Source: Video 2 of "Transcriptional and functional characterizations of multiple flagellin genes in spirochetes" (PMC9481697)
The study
The authors work with the oral spirochete Treponema denticola, whose flagella lie in the periplasm, between the outer membrane and the cell cylinder. They compare wild type (ATCC 35405) with four mutants, each with one flagellar filament gene (flaA, flaB1, flaB2 or flaB3) replaced by an erythromycin resistance marker.

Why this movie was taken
It is one of five videos of live cells seen by dark-field microscopy, where cells look bright on black; no fluorescent marker is described. The caption does not name the strain. By the order in the text it is probably the flaA deletion mutant, but the file numbering does not settle this and it could be another strain. For the paper's tracking, cells were in 1% methylcellulose, a viscous medium, and recorded for up to 30 s; this clip was probably made the same way. Single panel; the X and Y arrows at lower left are each marked 30 µm. No clock is printed and the frame interval is not given.

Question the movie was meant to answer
How do cells of this strain move, if at all, and how does this compare with the other strains?

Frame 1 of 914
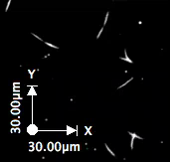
These are live *Treponema denticola*, spirochetes that swim with flagella enclosed in the periplasm. Motors near each cell pole turn filaments that run toward mid-cell between the outer membrane and the cell cylinder. In work on this and related spirochetes, FlaB proteins form the filament core and FlaA contributes to its sheath. Rotation of these stiff filaments against the flexible cylinder makes the body roll and bend, and a viscous medium such as methylcellulose gives it something to push against. The experiment asks how much of that propulsion survives when one filament protein is missing, if this is a mutant, probably the flaA deletion.

At the start, the cells are slender and intact, with single cells about 10–13 µm long. Two longer ones, near 20 µm, have a dim midpoint between two halves of roughly single-cell length, so they are probably dividing cells whose daughters have not separated, although end-to-end contact or a twist out of focus could look similar. Two branched figures are probably two or three cells adhering or crossing. The bodies are gently curved, without obvious regular waves at this resolution, which alone does not reveal the flagellar defect. One frame cannot show whether any motor is turning; the small dots, probably debris, may help separate swimming from drift.

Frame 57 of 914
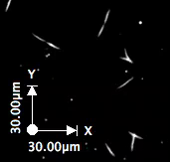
The two long, two-part cells are creeping lengthwise while the single cells stay almost still, so at least some of these spirochetes probably still generate thrust, though weakly. One long cell advances about 1.5 µm and the other just under 1 µm, each along its own axis and in a different direction. Most of the isolated dots shift by only about 0.2 µm, so common drift cannot explain this, although local flow could contribute. If the clip lasts about 30 s, that is roughly 0.5–0.8 µm/s.

In each long cell the halves travel together with the dim midpoint kept between them, which supports two joined daughters over a chance overlap. No large bending waves pass along the bodies, but rolling of so thin a cell would be hard to see here.

In the lower branched group, one arm lengthens by about 1 µm, probably by tilting or sliding against its partners. The still single cells may be stuck, paused or non-motile; this interval cannot say which.

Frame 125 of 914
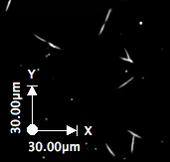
The two long, two-part cells keep creeping lengthwise while most single cells barely advance, so weak thrust remains the best explanation for their travel. One moves about 1.2 µm and the other about 0.8 µm, gradually rather than in a burst. On the assumed 30 s clip, that is roughly 0.4–0.5 µm/s, slower than before. Some dots now shift by 0.5 µm or more, so Brownian motion and local flow account for a larger share of small displacements than they seemed to earlier.

In the lower branched group, the crossbar cell shifts nearly 1 µm along its length, while the free end of the stem cell extends about 1 µm away from it. Their bright overlap fades, which favours separate cells sliding past one another, probably by flagellar thrust, although tilting could contribute.

The stem and the nearby single cell alternate slightly between curved and straight without much net travel. That would fit a curved body rolling in place, but changes this small do not prove motor rotation.

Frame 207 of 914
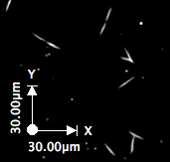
The most informative cell is now the crossbar of the lower branched group, which reverses along its own axis: it backs up by nearly 1 µm, slides forward by about 2 µm, then stops. The stem cell does not follow these moves; its free end only creeps outward by less than 1 µm. This looks like sliding by a separate cell, probably from a change in motor rotation. A release of elastic strain at the contact could also contribute.

The two long, two-part cells stop advancing. The one near the upper edge holds its place for most of the interval and regains only a few tenths of a micrometre late on. The other slips backward along its axis by about 0.8 µm, with both ends and its midpoint moving together, then stays put. That could be a reversal of its own weak thrust, although one faint dot wanders almost as far. Sustained propulsion is therefore less certain than before, while the halves remain joined.

The single cell beside the lower group goes from curved to nearly straight with little net travel, while the single cell below the V-shaped pair hardly moves. In that pair, one arm straightens without the cells separating, consistent with rolling or slight tilting while they remain in contact.

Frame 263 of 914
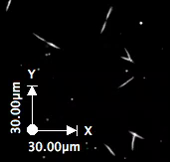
The stem cell of the lower branched group now reverses, drawing back toward its partner along its own axis, which extends the sliding seen earlier in the crossbar to the second cell. Its free end holds nearly still at first, then retreats by about 2 µm, mostly in one quick step before slowing. The crossbar stays almost in place, and the bright overlap that had faded at the junction returns as the stem shortens, so the stem probably slides back across or under it. Reversed motor rotation could drive this; elastic recoil at an adhesive contact, or tilting, could also contribute.

The two long, two-part cells now differ. One advances about 0.9 µm, mostly late in the interval, while the other nearly stalls. One small dot wanders as far, so this short advance is weak evidence of thrust by itself.

The unattached single cells still make almost no net progress. The V-shaped pair remains in contact, with a dimmer overlap and a slightly altered outline that fits a small roll or slip.

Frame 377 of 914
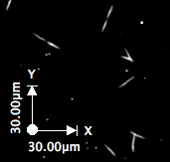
The stem cell of the lower branched group slides outward again, undoing about 1 µm of its recent retreat. A second turnaround favours repeated active sliding, probably from changes in motor rotation, over a single elastic recoil, though tilting could still contribute. Its free end waits at first, then extends gradually while the bright overlap fades again. Later the crossbar shifts about 0.7 µm along its own axis, close to the 0.5 µm that several dots move.

The long cell near the upper edge advances roughly 1.2 µm, nearly all in the first half, then stalls with its halves still joined. On the assumed 30 s clip, that is a brief run of about 0.5 µm/s. The other long cell stays in place, so thrust in this strain looks intermittent and differs between cells.

The V-shaped pair stays in contact while its overlap brightens and its tip fluctuates, consistent with slight rolling or slipping. The single cells make no progress beyond drift.

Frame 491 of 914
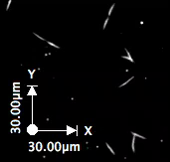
A single cell that had looked inactive now shuttles along its own axis, so motility is not confined to the long or attached cells. The cell beside the lower group advances about 2 µm, pauses briefly, then backs up about 2.5 µm and pivots slightly. Both of its ends move together, so the whole cell travels. The nearest dot drifts about 1 µm without following this turnaround, so flow cannot easily explain it; altered rotation of the polar motors probably does.

The long cell near the upper edge holds its place, slips back about 0.5 µm, then runs forward about 2 µm late in the interval. On the assumed 30 s clip that is about 1.2 µm/s, its fastest run so far. Its halves still travel as one unit, each slightly bowed. The other long cell stays stalled.

In the V-shaped pair, one arm extends about 1.5 µm and retracts while its partner stays put, favouring sliding between cells over rolling alone. The crossbar's late shift of just under 1 µm is no larger than dot drift. Thrust therefore persists here, but in short bouts, often reversed, so most cells gain little ground while the upper long cell keeps its advance.

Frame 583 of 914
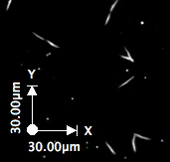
The crossbar cell of the lower branched group makes a clear one-way run, sliding outward along its axis. Its leading end advances about 3 µm, mostly in a mid-interval burst, then slows as its trailing end comes level with the stem's end, turning the overhang into a bent joint. Nearby dots drift about 0.5 µm or less, so flagellar thrust is the likely cause. The cells stay in contact where the slide ends, possibly because they adhere near their poles. The stem bows more, which could reflect a pull through that contact or its own rolling.

The long cell near the upper edge continues its run, travelling almost 3 µm before slowing, roughly 1 µm/s on the assumed 30 s clip. Both halves move together as the leading tip leaves view, so some bouts are longer than the short, reversible ones described earlier.

The other long cell slips backward along its axis by about 0.5 µm, its ends and midpoint together, a shift no larger than dot drift. In the V-shaped pair, one arm extends about 1 µm late on. The single cell beside the lower group straightens without much travel, consistent with rolling or tilting.

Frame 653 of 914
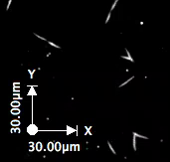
The crossbar cell of the lower branched group reverses, sliding back about 1.6 µm along its axis in the first half of the interval before stopping. Its trailing end again projects slightly past the stem and the bright overlap returns, so the polar contact, if adhesive, still permits sliding. Nearby dots move about 0.7 µm or less, so altered motor rotation is the likely driver, though the stem straightens during the same slide and release of its bend could have helped.

In the V-shaped pair, one arm retracts just over 1 µm, undoing its late extension; tilting could do the same. The single cell beside the lower group bends again as its upper end swings about 1.4 µm while its lower end hardly moves, consistent with rolling or pivoting without propulsion.

The long cell that had just slipped backward now moves forward about 1 µm along its axis while its closest dots barely move. This turnaround suggests that weak, reversible thrust survives in it. The other long cell slows to a similar pace, so bouts still differ in direction and timing between cells.

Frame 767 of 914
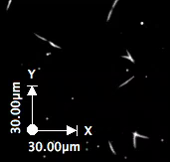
Both cells of the lower branched group are translating past each other, and tilting no longer explains the stem well. The stem's free end retreats nearly 2 µm, mostly in the first two-thirds of the interval, while its other end emerges beyond the crossbar as a short spur. Movement of both ends in the same direction means the whole cell slid. Meanwhile the crossbar backs up about 1 µm, pauses, then moves forward by the same amount late on, leaving almost no net displacement. Independent timing in touching cells fits separate reversals of their motors, though each may also push on its partner.

In the V-shaped pair, the upper arm's cell also slides 1–1.5 µm along its axis, mostly at the end, with tip and junction moving together.

The long cell near the upper edge creeps on by almost 2 µm, about 0.5 µm/s on the assumed 30 s clip. The other long cell's 0.5 µm shift matches dot drift, so its resumed thrust remains doubtful. The unattached single cells gain no ground.

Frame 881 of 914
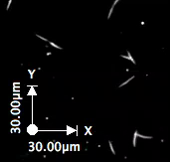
The two cells of the lower branched group take turns: first the crossbar runs outward, then the stem slides past it, which further supports independently controlled thrust. The crossbar pauses briefly, and its free end then advances just over 2 µm in one burst, roughly 2 µm/s on the assumed 30 s clip, before stopping. Its trailing overhang disappears, so the whole cell translated. Once it stops, the stem moves about 1 µm along its own axis, its free end retreating while the spur beyond the junction lengthens. The nearest dot drifts only about 0.4 µm, so flow is an unlikely driver, although contact forces could contribute.

The long cell near the upper edge withdraws just under 2 µm further out of view, then stalls. The other long cell shifts about 0.7 µm forward along its axis while its neighbouring dots move only about 0.3 µm, so weak thrust there is plausible, though the shift is small. In the V-shaped pair, the arms slip about 1 µm in different directions, favouring cell-on-cell sliding over drift. Unattached single cells still make no clear progress.

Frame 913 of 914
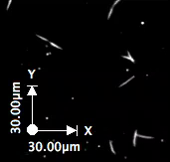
The lower crossbar cell starts another outward bout after a pause. Its free end advances just under 1 µm over the interval, roughly 1 µm/s on the assumed 30 s clip, while the nearest dot hardly moves. Its contact also shifts slightly down the stem and its bow flattens, so thrust probably combines with straightening.

In the V-shaped pair, one arm and the common tip each draw in by about 0.7 µm as the overlap brightens, consistent with sliding deeper into contact, though tilting could look the same. The single cell beside the lower group bends at its upper end without advancing, as a rolling curved body might. Both long cells stall; the one at the upper edge only bows more, its halves still joined.

This strain is therefore probably motile, but weakly and in intermittent bouts. Most cells reverse or stay put and end close to where they began, whereas the upper long cell kept almost all of its advance. If it is the flaA mutant, its motors and remaining filaments can still generate thrust; judging any deficit requires the other strains.

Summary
These *Treponema denticola* probably move by rotating periplasmic flagella against a flexible cell cylinder, although neither flagella nor body rolling is resolved. Times are frame numbers; rates assume a 30 s clip. The long, two-part cell near the upper edge, probably two undivided daughters, moved about 14 µm between frames 1 and 913, averaging nearly 0.5 µm/s. It ran fastest around frames 460–583 (about 1 µm/s) and slowed, stalled or briefly slipped back between bouts. The other long cell gained less than 3 µm and twice backed up along its axis (before frames 207 and 583), so it is at most weakly motile.

In the lower contacting pair, the crossbar cell reversed by frame 207, ran outward by 583, backed up by 653 and ran outward again by 881 and 913, gaining about 6 µm. The stem cell reversed at other times, so the cells slid past each other. The V-shaped pair slipped slightly. One single cell shuttled by about 2 µm before frame 491. The single cell below the V-shaped pair moved only with several dots that share one steady drift of about 1.3 µm, so this cell and those dots are probably stuck to the glass. Other dots wandered freely by up to about 3 µm.

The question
The movie answers partly. Some cells move, lengthwise and in intermittent bouts. The clearest evidence is the long cell's advance across frames 1, 207, 491, 653 and 913, far beyond dot drift. Reversals by the lower pair before frames 207, 263 and 653, and by the single cell before frame 491, are also hard to explain by flow. Most other cells make little or no net progress, and small shifts cannot be separated from drift. In other work *T. denticola* swam at about 6 µm/s in 1% methylcellulose (PMC7225975), so these cells appear slow if the assumed clip length is right. In the companion Video 1, cells left their starting places far more within a similar number of frames. That fits a motility defect here, but the strains are unnamed, the frame interval is unknown and few cells are visible, so the movie cannot tie slowness to loss of FlaA.

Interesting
First, the farthest-travelling cell was a probable predivisional chain, its halves moving together throughout. Motors in both daughters might add thrust, or their coordination might suppress reversals. Confidence is low, since the other long cell made little headway and reversed. Tracking many cells by length, with membrane and flagellar labels, would test this.

Second, the lower pair stayed in contact while changing from a crossbar over the stem's end (frame 207), through an end-to-end bend (583), to one cell's end against the other's side (913). I am fairly confident they slid; adhesion is a guess, as overlap in depth could mimic it. Three-dimensional imaging, optical-trap pulling and adhesin mutants would test it.

Third, the lower single cell straightened and bent repeatedly, ending with one end hooked (913) and little net travel. One end's flagellar bundle may bend the body independently, or a curved cell may roll while stuck. Confidence is low. High-speed imaging with surface beads, alongside a motorless mutant, would separate these.

